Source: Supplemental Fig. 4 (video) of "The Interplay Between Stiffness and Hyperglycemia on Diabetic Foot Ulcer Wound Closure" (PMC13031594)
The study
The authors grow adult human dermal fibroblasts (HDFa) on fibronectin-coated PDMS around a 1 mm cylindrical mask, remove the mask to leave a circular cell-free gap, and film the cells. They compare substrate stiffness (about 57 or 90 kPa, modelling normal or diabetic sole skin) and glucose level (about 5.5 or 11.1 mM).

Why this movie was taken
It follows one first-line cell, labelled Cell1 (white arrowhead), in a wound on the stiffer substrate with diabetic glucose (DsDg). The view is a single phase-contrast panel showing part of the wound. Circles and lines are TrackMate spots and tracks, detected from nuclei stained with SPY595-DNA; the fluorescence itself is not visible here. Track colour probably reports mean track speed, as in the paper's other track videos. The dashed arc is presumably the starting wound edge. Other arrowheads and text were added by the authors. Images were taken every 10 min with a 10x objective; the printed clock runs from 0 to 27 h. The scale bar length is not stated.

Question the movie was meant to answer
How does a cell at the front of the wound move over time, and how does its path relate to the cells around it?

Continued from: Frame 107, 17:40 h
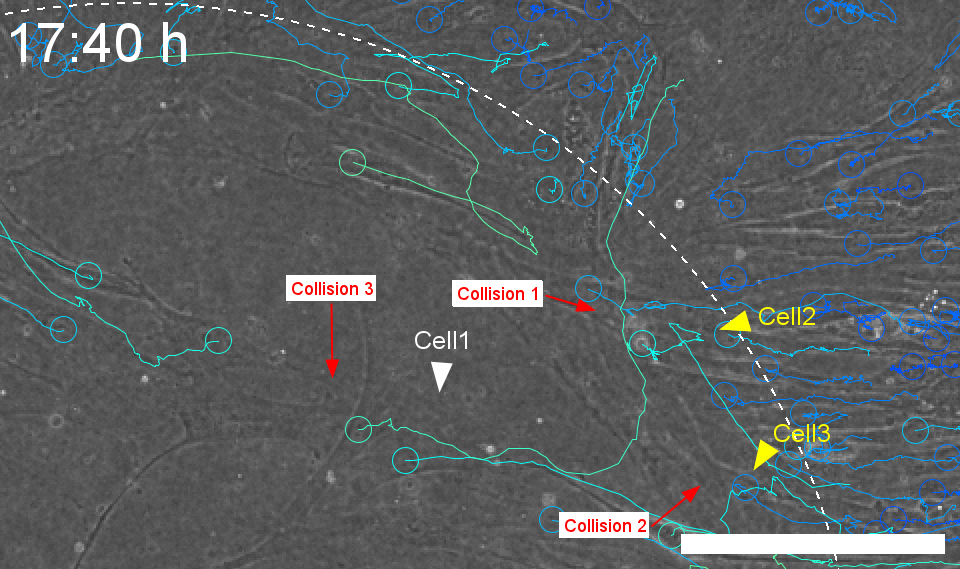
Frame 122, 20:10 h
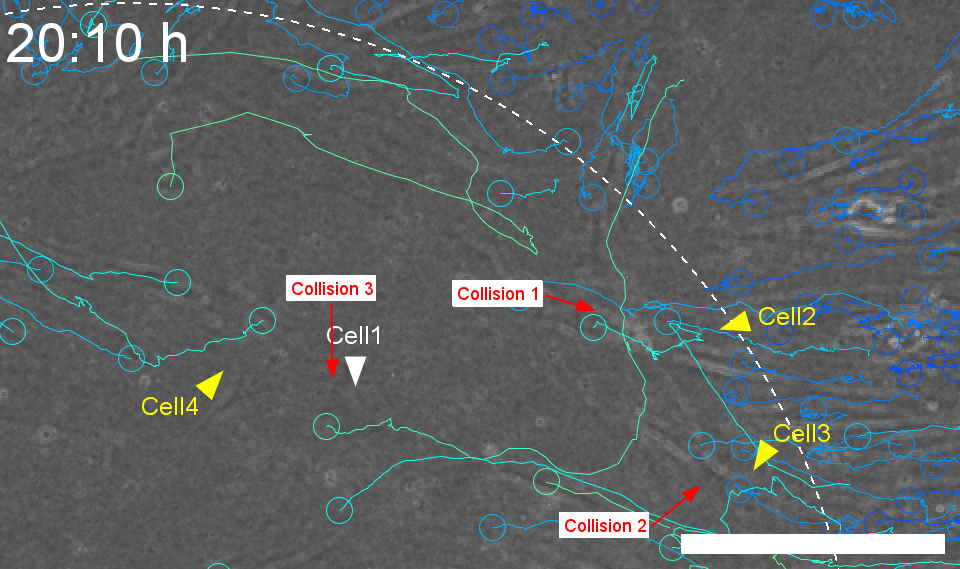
Cell1 slows further at the third collision without turning. Its nucleus creeps about 20 µm in 2.5 h (roughly 8 µm/h, if the arc marks the mask), while the opposing deep fibroblast, now labelled Cell4, pauses around 18:30-19:00 with a slight backward step, then resumes. Their nuclei close to about 85 µm apart, so any contact suppresses protrusion only partly. Cell1's long oblique process persists, so its split polarity may contribute as much as contact. Fibroblasts behind Cell4 keep advancing, so closure continues from that side.

Cell3 now steers off Cell1's route at about 22 µm/h, widening their spacing from about 40 to 55 µm. This weakens my idea of simple trail-following and suggests contact avoidance or attraction to open substrate.

Near the second collision site a fibroblast almost certainly divides. It rounds up with a bright rim by 17:50, gives way to two rounded bodies with separate nuclei by 18:20-18:30, and both flatten soon after. One daughter then runs about 50 µm inward within half an hour, so proliferation also feeds the front.

The strand-following cell pauses, then its nucleus jumps about 50 µm between 19:00 and 19:20. Its body compacts with a bright rim, then it turns about 90° inward, probably because rear adhesions released and a new front formed. Cell2 starts to drift inward, about 30 µm by 20:10.

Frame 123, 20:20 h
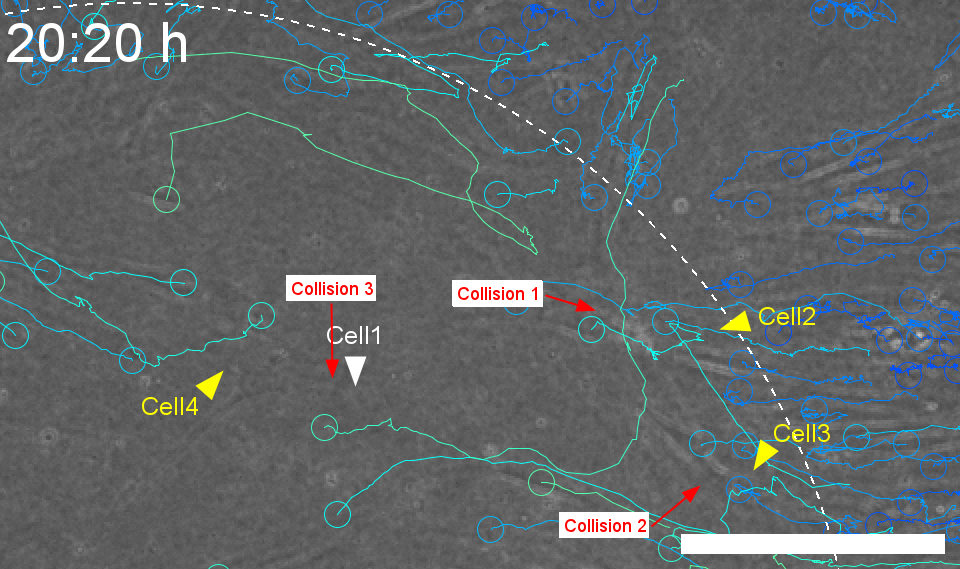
Cell1 remains held up at the third collision, and Cell4 may now be turning aside. If the arc marks the 1 mm mask, Cell1's nucleus creeps about 2 µm in 10 min, while Cell4's moves about 3 µm but bends from its earlier diagonal course, so their spacing widens slightly to nearly 90 µm. That would fit local contact inhibition, with protrusion suppressed on the shared side and favoured elsewhere. The step is small enough to be ordinary wobble, however, and no junction is resolved.

Cell3 steps about 3 µm farther from Cell1's path, continuing its divergence. The strand-following cell keeps its new inward heading at about 9 µm in 10 min, so its sharp turn has become a sustained run, probably behind a stabilised front. A faint bright streak lies across its path beside the nucleus, perhaps a cell edge, but its lamella is not resolved.

Behind Cell4, two fibroblasts gain about 4 µm each and another nucleus enters view, so supply from that side continues despite the local stall.

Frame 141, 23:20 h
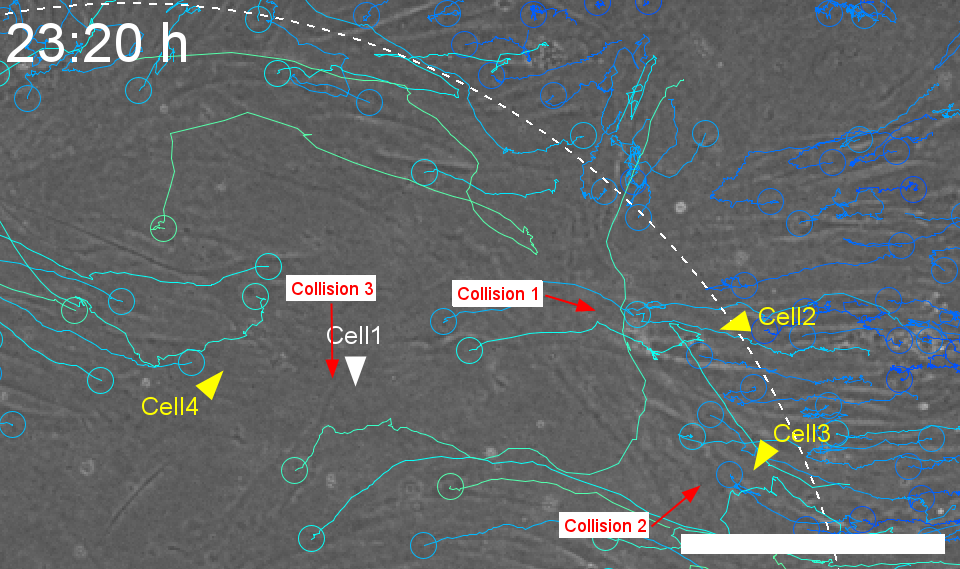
Cell1 and Cell4 now steer apart, which would fit contact inhibition with redirection. Cell1 turns about 50-60° from its earlier heading and keeps a steady 12 µm/h, if the arc marks the mask. Cell4 nearly stalls, shifts about 14 µm sideways and finally edges back, so their spacing grows from about 90 to 125 µm. Yet Cell1's new heading matches the long oblique process it had extended hours before the marked collision. Contact may therefore have tipped a balance between existing fronts rather than induced a new one, and the nucleus may simply be following the end that won. A haze over most of this interval hides thin processes, so contact cannot be judged.

Cell1's turn brings it onto a course parallel to Cell3's, which advances early, then slows; they close to about 50 µm without recoil.

The strand-following cell's inward run was not sustained: it stalls after roughly 40 min and then only shifts sideways.

Cell2, almost stationary for most of the day, now runs about 85 µm into the gap across Cell1's old path, fastest (about 60 µm/h) around 21:30-22:10. Its arrest after the first collision was thus reversible. The fibroblast beside it also moves inward, and the daughter along Cell3's route advances about 70 µm before pausing near 23:00. A follower overtakes Cell4. Local stalls therefore reroute individual cells without halting the population.

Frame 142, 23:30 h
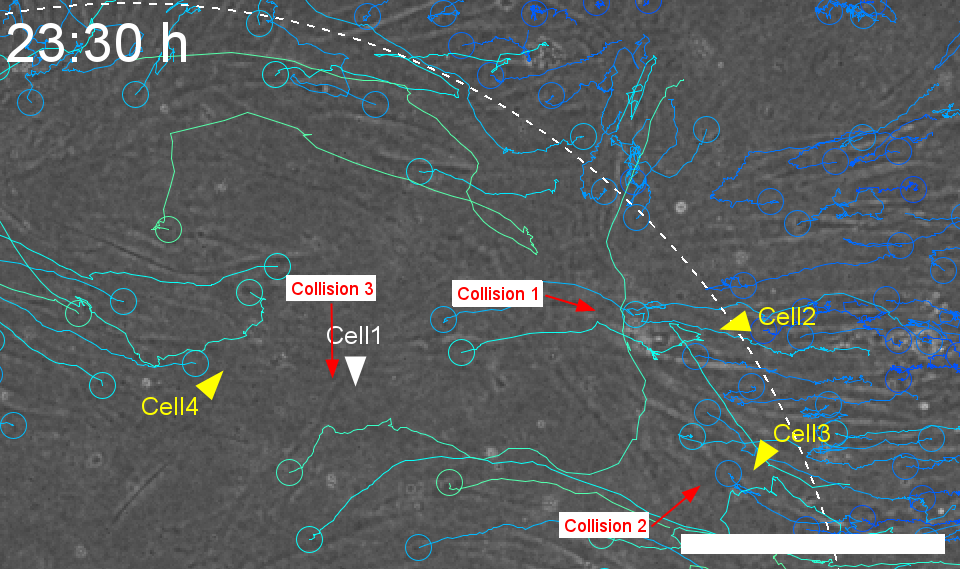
Cell1 remains motile after the third collision and may be steering back toward its original inward course. If the arc marks the 1 mm mask, its nucleus gains about 4 µm in 10 min, faster than its recent 12 µm/h average, but one step is weak evidence for a stronger front. Cell3 moves only about 2 µm ahead of it, and they stay about 50 µm apart without recoil.

Cell4 backs away a further 5 µm, so its retreat is becoming more than wobble. Inhibition from Cell1 could still contribute. However, the follower beside Cell4 advances about 6 µm past it, so crowding or contact from its own side is another plausible cause; no junction is resolved.

The strand-following cell shifts about 3-4 µm sideways without losing the depth it gained, so it has stalled rather than retreated, probably because its inward front has not been rebuilt. Near the first collision site, Cell2 continues its run with about 6 µm while the fibroblast beside it barely moves, so migration remains individually controlled.

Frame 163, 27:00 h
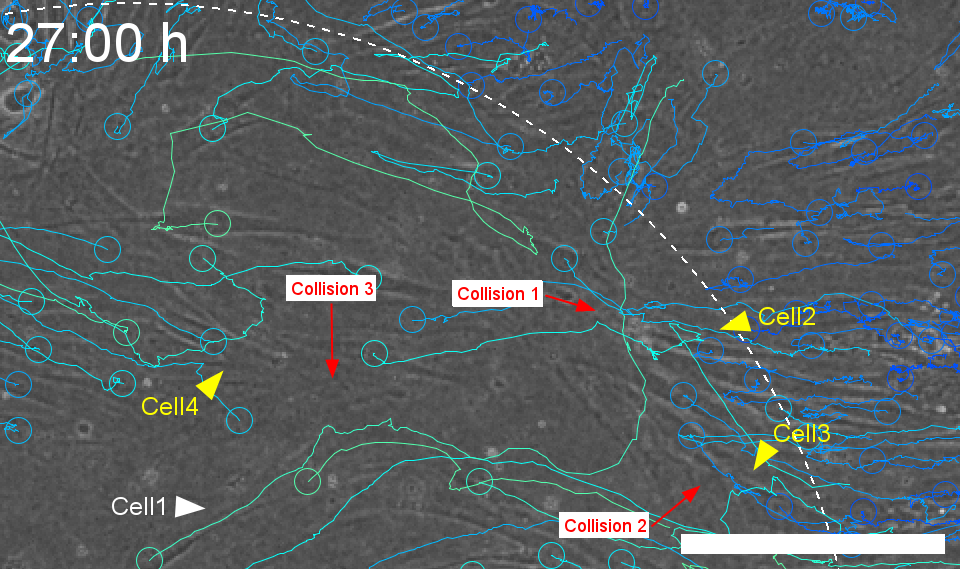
Cell1 has fully escaped the third collision and regained a persistent run, so the slowdown was reversible rather than a permanent loss of motility. If the arc marks the 1 mm mask, it speeds up from about 20 to 30-38 µm/h, near its first-run speed, bends partly back inward and covers about 110 µm. Probably one front finally dominated and stabilised on open substrate. Cell3 falls behind and leaves the field. The daughter of the earlier division reaches Cell1's old route and follows it inward, allowing track or matrix guidance, or simply shared access.

Cell4 retreats steadily by about 40 µm even as Cell1 departs, so crowding or other neighbours probably now contribute. A neighbour of Cell4 pauses, then turns into the open space nearby. The follower that overtook Cell4 advances about 60 µm toward cells from the opposite edge, leaving nuclei about 40 µm apart. Cell2 is among those opposite cells: it presses on about 60 µm and slows as the two fronts approach, so cells from both sides are about to bridge the gap.

The strand-following cell stays put until about 26:00, then moves some 30 µm sideways along the wound's circumference rather than deeper. By the end the gap is populated but not packed: Cell1's net path of about half a millimetre combines individual runs with neighbour-associated pauses and turns.

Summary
Dermal fibroblasts repopulate the gap as loosely coupled, individually polarised cells. Protrusion, adhesion and contraction probably drive each one, while neighbours, and perhaps fixed circumferential marks on the substrate, bias its steering. Distances assume the arc marks the 1 mm mask.

Cell1 hesitates until about 02:20, then runs at about 35 µm/h and crosses the arc just after 04:00. Near Cell2 (06:40-08:20) it slows while Cell2 backs away almost 20 µm; Cell1 then passes. It stalls near Cell3 at 09:20 and swings roughly 90° into open gap by 12:50, along a margin already facing that way at 09:10. From about 14:00 it probably extends a long oblique process while its nucleus slows, before the marked third collision with Cell4 at 17:40. After 20:20 it leaves along the line of that process as the two steer apart. It recovers to 30-38 µm/h, ending about 500 µm from its start.

Meanwhile Cell2 resumes and crosses Cell1's old path (21:00-23:20), Cell3 follows Cell1 and later diverges, cells from other parts of the wound enter, and a fibroblast near the second collision site almost certainly divides (17:50-18:30). Crowded cells behind mostly move slowly. By 27:00 the gap is populated but not packed.

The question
Partly answered. The path is clear: Cell1 moves inward in persistent runs separated by pauses and turns, rather than with a sheet. Frames at 06:40-09:10, 09:20-12:50 and 17:40-23:20 show slowing or turning near neighbours, with different outcomes: passing, a sharp turn, then a prolonged slowdown and divergence. This fits contact inhibition of locomotion, in which protrusion stops at the contact and new protrusions form away from it [PMC4761371], but the cause is not shown. Nuclei stay about 40-110 µm apart, no junction is resolved, haze hides processes after 20:10, some slowing precedes the marked collisions, and in the last two encounters Cell1 exits along a protrusion that predates the label. One cell in one condition cannot separate contact from spontaneous steering, or show what stiffness or glucose contributes.

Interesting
1. The strand-following fibroblast reverses along its long axis (15:40-17:30), its nucleus jumps about 50 µm (19:00-19:20), then it turns inward. This could mean front-rear switching followed by rear release. The reversal is clear; the mechanism is a guess. Test by imaging paxillin and myosin II, with and without a ROCK inhibitor.

2. Protrusion leads the nucleus by hours. Cell4 extends a long process (by 09:10) before its nucleus advances about 50 µm (by 12:50), and Cell1 probably extends its oblique process (by 14:30) well before its nucleus follows that line (after 20:20). Nuclear transport, or competition between fronts, may limit speed and decide turns. Moderately sure for Cell4, less for Cell1. Test with membrane and nuclear labels and by disrupting the LINC complex, comparing stiffness and glucose levels.

3. Cell3 approaches within about 40 µm behind Cell1 without recoil (17:30), whereas Cell2 retreats after a more head-on approach. Contact inhibition may depend on which cell regions meet, or Cell3 may follow matrix left by Cell1. Low confidence, from few encounters. Test by scoring many encounters by angle with labelled membranes and a Rac reporter, and by labelling deposited fibronectin.

